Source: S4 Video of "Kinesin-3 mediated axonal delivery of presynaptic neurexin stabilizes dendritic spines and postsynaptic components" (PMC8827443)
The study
The authors follow synapses made by cholinergic motor neurons onto the dendritic spines (small finger-like protrusions) of GABAergic DD motor neurons in living C. elegans, and test the role of the presynaptic adhesion protein neurexin (NRX-1) and its transport.

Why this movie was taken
It is part of the live imaging of spines in wild type and nrx-1 mutants at different ages. This animal is an nrx-1(wy778) null mutant, about 16 hours after hatch. The caption gives the marker as Pflp-13::myrGFP, membrane-bound GFP in DD neurons (a related figure lists mCherry for similar recordings). The single panel is in inverted grey: dark means more fluorescence. Worms were paralysed with muscimol in hydrogel; confocal z-stacks were taken every 5 min. The printed clock runs from 0 to 120 mins. The methods say DD1 dendrites were filmed. No scale bar is seen in the supplied frames.

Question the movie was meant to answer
How do the dendrite's protrusions behave over about two hours in a young animal lacking neurexin: do they appear, lengthen, shorten, disappear or stay unchanged?

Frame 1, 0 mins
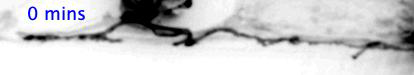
The DD motor neuron, probably DD1, is a GABAergic cell whose myristoylated GFP coats its membrane, so the marker outlines its shape but does not show synapses or receptors. In *C. elegans*, DD neurons rewire around the L1–L2 transition: the ventral process becomes a dendrite that receives cholinergic input, while GABA release moves to the dorsal side. Actin-supported spines then face cholinergic vesicles and carry receptor-associated proteins (PMC6802951). Juvenile dorsal inputs are cleared only by about 22 h after hatch (PMC10657367), so at 16 hours this neuron is probably still converting.

Neurexin normally sits in the presynaptic partner's membrane and helps organise the contact. Loss of *nrx-1* reduces spine-like protrusions by the L2 stage (PMC6057746), so the question here is how the remaining ones behave.

The small closed rim with a paler interior is probably the cell body. A neurite arches from it to the anterior dendrite, the stretch in which DD1 spines are usually counted, and a thinner process runs posteriorly. The intense mass above the arch is probably pharyngeal, from a co-injected marker or other *flp-13*-expressing cells. A short process lies beneath the soma's posterior end, and far along the posterior process a slender finger ends in a slight swelling. A third finger runs from the arch–dendrite junction back toward the soma; wild type has one in the same place, so it may be a regular branch. Some outgrowth has thus occurred without neurexin, but one frame cannot tell stable spines from transient filopodia.

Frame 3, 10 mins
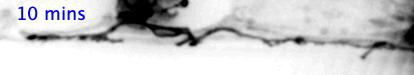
The DD neuron keeps its protrusions over these ten minutes while its ventral processes slide relative to other tissue. The posterior process and its slender distal finger move away from a nearly stationary soma, the anterior dendrite hardly moves, and the strongly labelled, probably pharyngeal mass slides the opposite way. Layers of the body are therefore shearing past each other, probably as the paralysed animal settles or relaxes in its mount; this is not spine migration.

The distal finger travels with its base, its tip leading slightly, and shows no clear change in length. The clearest local change is beneath the posterior end of the soma, where the short process now stands apart from the descending neurite as a fork. The process and the foot of that neurite move together by about the same amount, which slants the neurite and opens the angle. The process was therefore probably exposed rather than newly grown, although some remodelling at its base is possible.

Known filopodia on DD dendrites can extend and retract within minutes (PMC6802951), so survival across three time points hints at some structural support without neurexin. It does not show that these protrusions carry synapses.

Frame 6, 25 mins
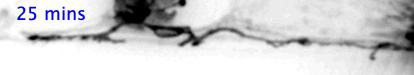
The DD neuron keeps its set of protrusions, but the slender distal one changes posture. Between 10 and 15 min it goes from a straight, slanted finger to a steeper, curved one with a small knob or hook at its tip, and it holds that form through 25 min. The tip moves about twice as far as the attachment at its base, so simple carriage by the dendrite does not explain the bend. Its length along the curve stays about the same, so the finger has probably flexed rather than shortened. The flexing coincides with continued shear: the posterior process still slides away from the soma and the mass above slides the other way, both slowing by 25 min. A finger whose tip is held by neighbouring tissue would be bent by that movement. Remodelling of its actin core or a turn in depth could also contribute, and membrane GFP cannot separate these.

The finger at the arch–dendrite junction and the short process of the fork merely travel with their parent neurites. The fork that opened by 10 min has stayed open, which fits a pre-existing process being exposed. Without neurexin, then, these protrusions have lasted 25 min, and one has changed shape without being lost.

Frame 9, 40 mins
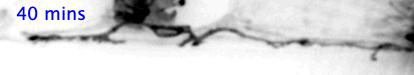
The DD neuron holds its recognised protrusions almost unchanged for these 15 minutes, with no clear lengthening, retraction or loss. The slender distal finger keeps the curved shape and knobbed tip it took on by 15 min; its tip shifts only slightly and the dendrite beneath shifts with it. The junction finger and the fork beneath the soma also persist. The sliding between tissue layers has nearly stopped, and the distal finger's posture has stopped changing at the same time, which fits a mechanical cause for the earlier bend better than continuous actin-driven probing, though a single bout of actin remodelling is still possible.

By 35–40 min a faint nub can just be made out on the ventral side of the anterior dendrite, near its end. It is still so close to the blur of the shaft that a new protrusion cannot yet be told from a small change of focus.

Survival to 40 min suggests that the established protrusions have support that does not depend on neurexin, probably from the dendrite's own cytoskeleton or other adhesion molecules. It cannot show whether they would last to later ages.

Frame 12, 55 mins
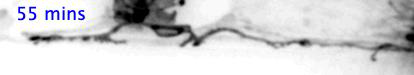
The DD neuron appears to be putting out a small new protrusion from its anterior dendrite. The nub near that end, barely distinguishable at 40 min, becomes a short knob standing off the ventral side by 50–55 min, and its signal rises by roughly 40% while the parent shaft and the junction finger hold steady or dim slightly. The surrounding tissue hardly moves in this interval, so neither sliding nor a general gain in fluorescence explains it. Local outgrowth is the simplest reading, probably a young spine or filopodium driven by actin; a protrusion already present but rotating into view around the shaft's axis remains possible. If it is new, outgrowth can still begin without neurexin.

The established protrusions stay as they were. The slender distal finger keeps its bend and knobbed tip, now for about 40 min, and the short process of the fork and the junction finger still leave their parent neurites at the same places. Any actin turnover inside them is probably balanced, with no net change in length, although growth and regrowth between time points could be missed.

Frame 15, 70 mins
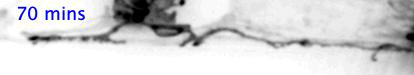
The DD neuron's newly visible anterior knob persists from 55 to 70 min without further clear growth, so it is more than a one-frame fluctuation. It keeps its place on the shaft and its signal stays near the level reached at 55 min. Filopodia on DD dendrites can retract within minutes (PMC6802951); this one has now outlasted several time points, although whether it touches a cholinergic partner is unseen.

The other protrusions are in a steady state, with none lost. The slender distal finger, the junction finger and the short process of the fork all keep their positions and roughly their lengths. The distal tip looks slightly fainter by 70 min, but its reach is unchanged and other parts of the neuron dim too, so slow bleaching or a small focus shift explains this as well as any loss of membrane from the knob. The fork stays as open as before.

Seventy minutes of persistence suggests that, without neurexin, the established protrusions are not short-lived filopodia, though whether they are innervated spines or small branches remains unknown.

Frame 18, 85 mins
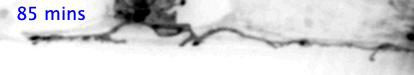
The DD neuron's anterior knob strengthens again between 75 and 85 min and now stands clear of the shaft with a compact, darker end. Its signal rises while the parent dendrite and the junction finger stay about as they were, so membrane is probably being added, although a local change in depth could also brighten it. The established protrusions show no clear gain, loss or change in length.

The slender distal finger makes the only directional change in posture: its tip swings slightly toward the soma, mostly between 80 and 85 min, while its attachment moves less. Its hook also looks a little more open, and the knob is still there, which argues against lasting loss of membrane from the tip after the fainter view at 70 min. The posterior process has begun to creep back toward the soma at about the same time, so tissue movement could be starting to tilt the finger; a small actin-driven bend is also possible.

Without neurexin, the established protrusions can flex slightly yet last at least 85 min, and the younger knob has lasted about 40.

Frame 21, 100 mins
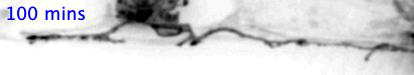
The slender distal finger continues the slow swing toward the DD soma that began around 80–85 min, while the neuron keeps all its protrusions. Its tip advances a little at each time point from 85 to 100 min, and the finger straightens out of its hook, with no clear gain or loss of length.

Much of this is probably mechanical. The finger's base and the neighbouring dendrite also shift toward the soma, by less than the tip, while the fluorescent mass deeper in the body slides the other way. These are the directions of the first 25 min reversed, so as the layers shear back a flexible finger is tilted back with them, although actin remodelling might add to the bend.

The small anterior knob remains distinct and slightly stronger, so it has held through this change of tissue position. The fork's short process and the junction finger travel with their parent neurites. Without neurexin, the established protrusions have now lasted 100 min; whether any contact cholinergic partners remains unseen.

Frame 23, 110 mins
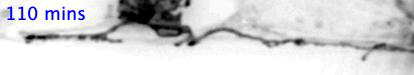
The DD neuron's ventral processes now slide almost as one piece past the soma, carrying their protrusions with them, and none is clearly gained, lost or changed in length between 100 and 110 min. The slender distal finger's tip moves further toward the soma, but the nearby dendritic swelling travels almost as far, so little independent bending remains. The fork's short process moves the same way by a similar amount, as do the anterior dendrite and the junction finger, which is thereby carried away from the cell body.

The soma itself barely moves, and the labelled mass above it drifts the opposite way by a similar distance. The neurite descending from the soma becomes steeper and the fork angle narrows, as expected if the neurite's lower end is dragged while its upper end stays put. This strengthens the case for shear between tissue layers rather than actin-driven motility, although it does not exclude actin remodelling in the earlier bends.

The young anterior knob is carried along too and leans slightly toward the end of the dendrite, the same direction in which the tissue slides, so it behaves as a flexible protrusion. Without neurexin, the established protrusions have now lasted 110 min.

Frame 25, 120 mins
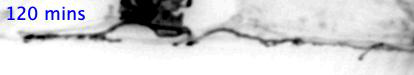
The DD neuron ends the two hours with its established protrusions intact: from 110 to 120 min none appears or disappears, and none clearly changes length. The ventral processes still creep past a nearly stationary soma, carrying the fork's short process and the junction finger, and they finish close to their original alignment with it.

The slender distal finger advances somewhat farther than the neighbouring dendrite, but its neck and tip move together and its slant holds, so it shifts as a unit with no clear further bending or lengthening. Drag from adjacent tissue at its attachment is the likeliest reason.

The anterior knob is still there, now close under the end of the dendrite. The tissue has returned nearly to where it was at 0 min, yet the knob's signal is over twice that at the same site then, while the junction finger has nearly its starting brightness. The reversal of sliding did not undo the knob, which favours real outgrowth over exposure by tissue movement, though rotation of the shaft is not excluded.

In this young *nrx-1* null animal, then, established protrusions flex but persist for two hours, and one small protrusion probably forms and lasts. Neurexin is not required for either over that time. One animal without a synaptic marker cannot show whether spine number, innervation or maintenance at later ages is normal.

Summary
DD motor neurons change from sending to receiving synaptic input around the L1–L2 transition. Their ventral process becomes a dendrite whose actin-supported spines face cholinergic release sites. Presynaptic neurexin, absent here, normally helps organise that contact. In this roughly 16-hour animal, probably still rewiring, myristoylated GFP outlines three protrusions from the first frame: a slender knob-tipped finger far along the posterior process, a short process beside the probable soma, and a finger at the junction with the anterior dendrite, which may be a regular branch because wild type has one there.

All three persist from 0 to 120 min. A fourth, small protrusion becomes visible near the end of the anterior dendrite at 35–45 min, strengthens until about 100 min and is still present at the end. The distal finger is slanted at 0 min, hooked from about 15 to 80 min, then leans back toward the soma. The ventral processes likewise slide away from a nearly stationary soma, pause, and return from about 80–85 min, while the labelled mass above moves the opposite way each time. Matching reversals make tissue shear the likeliest main cause of the bending, although actin could contribute. The protrusions' persistence implies support independent of neurexin over two hours.

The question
In this neurexin null, the established protrusions persist and flex without clear sustained lengthening or shortening, none disappears, and one small protrusion probably appears. Its signal rises more than twofold while the junction finger ends near its starting brightness, and it remains when the tissue has returned almost to its starting position, so sliding or general brightening does not explain it; local rotation of the shaft could. The distal finger's straight-line reach falls slightly as it hooks and partly recovers, best explained by bending and tilt.

A wild-type recording at the same age also shows a long-lasting spine on the posterior process that changes shape, so persistence with flexibility is not peculiar to the mutant. One animal of each kind cannot compare rates. Fewer spine-like protrusions in L2 mutants are known from other work (PMC6057746), and the same group attributes to neurexin a role in maintaining young spines (PMC11577049). Two hours of persistence here does not contradict loss over later hours. Stubby or out-of-focus spines, and changes reversed within five minutes, could be missed, and innervation is not reported.

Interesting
1. The ventral processes slide past the soma and return, the deeper mass moves oppositely, and the distal finger's lean follows. The finger may be a compliant structure tethered to tissue that moves differently from its base. I am confident of the reversal, less so of the tether. Co-imaging muscle, epidermis and an actin reporter would separate drag from active bending.

2. A small protrusion emerges on the anterior dendrite, the usual spine-bearing region, without neurexin. It may be a spine that can start but not mature, or a filopodium. Its appearance is fairly certain, its identity and true outgrowth less so. Labelling acetylcholine receptors and cholinergic vesicles, and following the same protrusion for a day in mutant and wild type, would test whether neurexin is needed for its survival.

3. Dark swellings recur along the anterior dendrite and largely keep their spacing; patchy swellings also occur there in wild type. They could be remnants of juvenile GABA release sites, organelle-filled varicosities or folded membrane. The pattern is moderately certain, its meaning speculative. GABA-vesicle and mitochondrial markers followed during rewiring would discriminate.

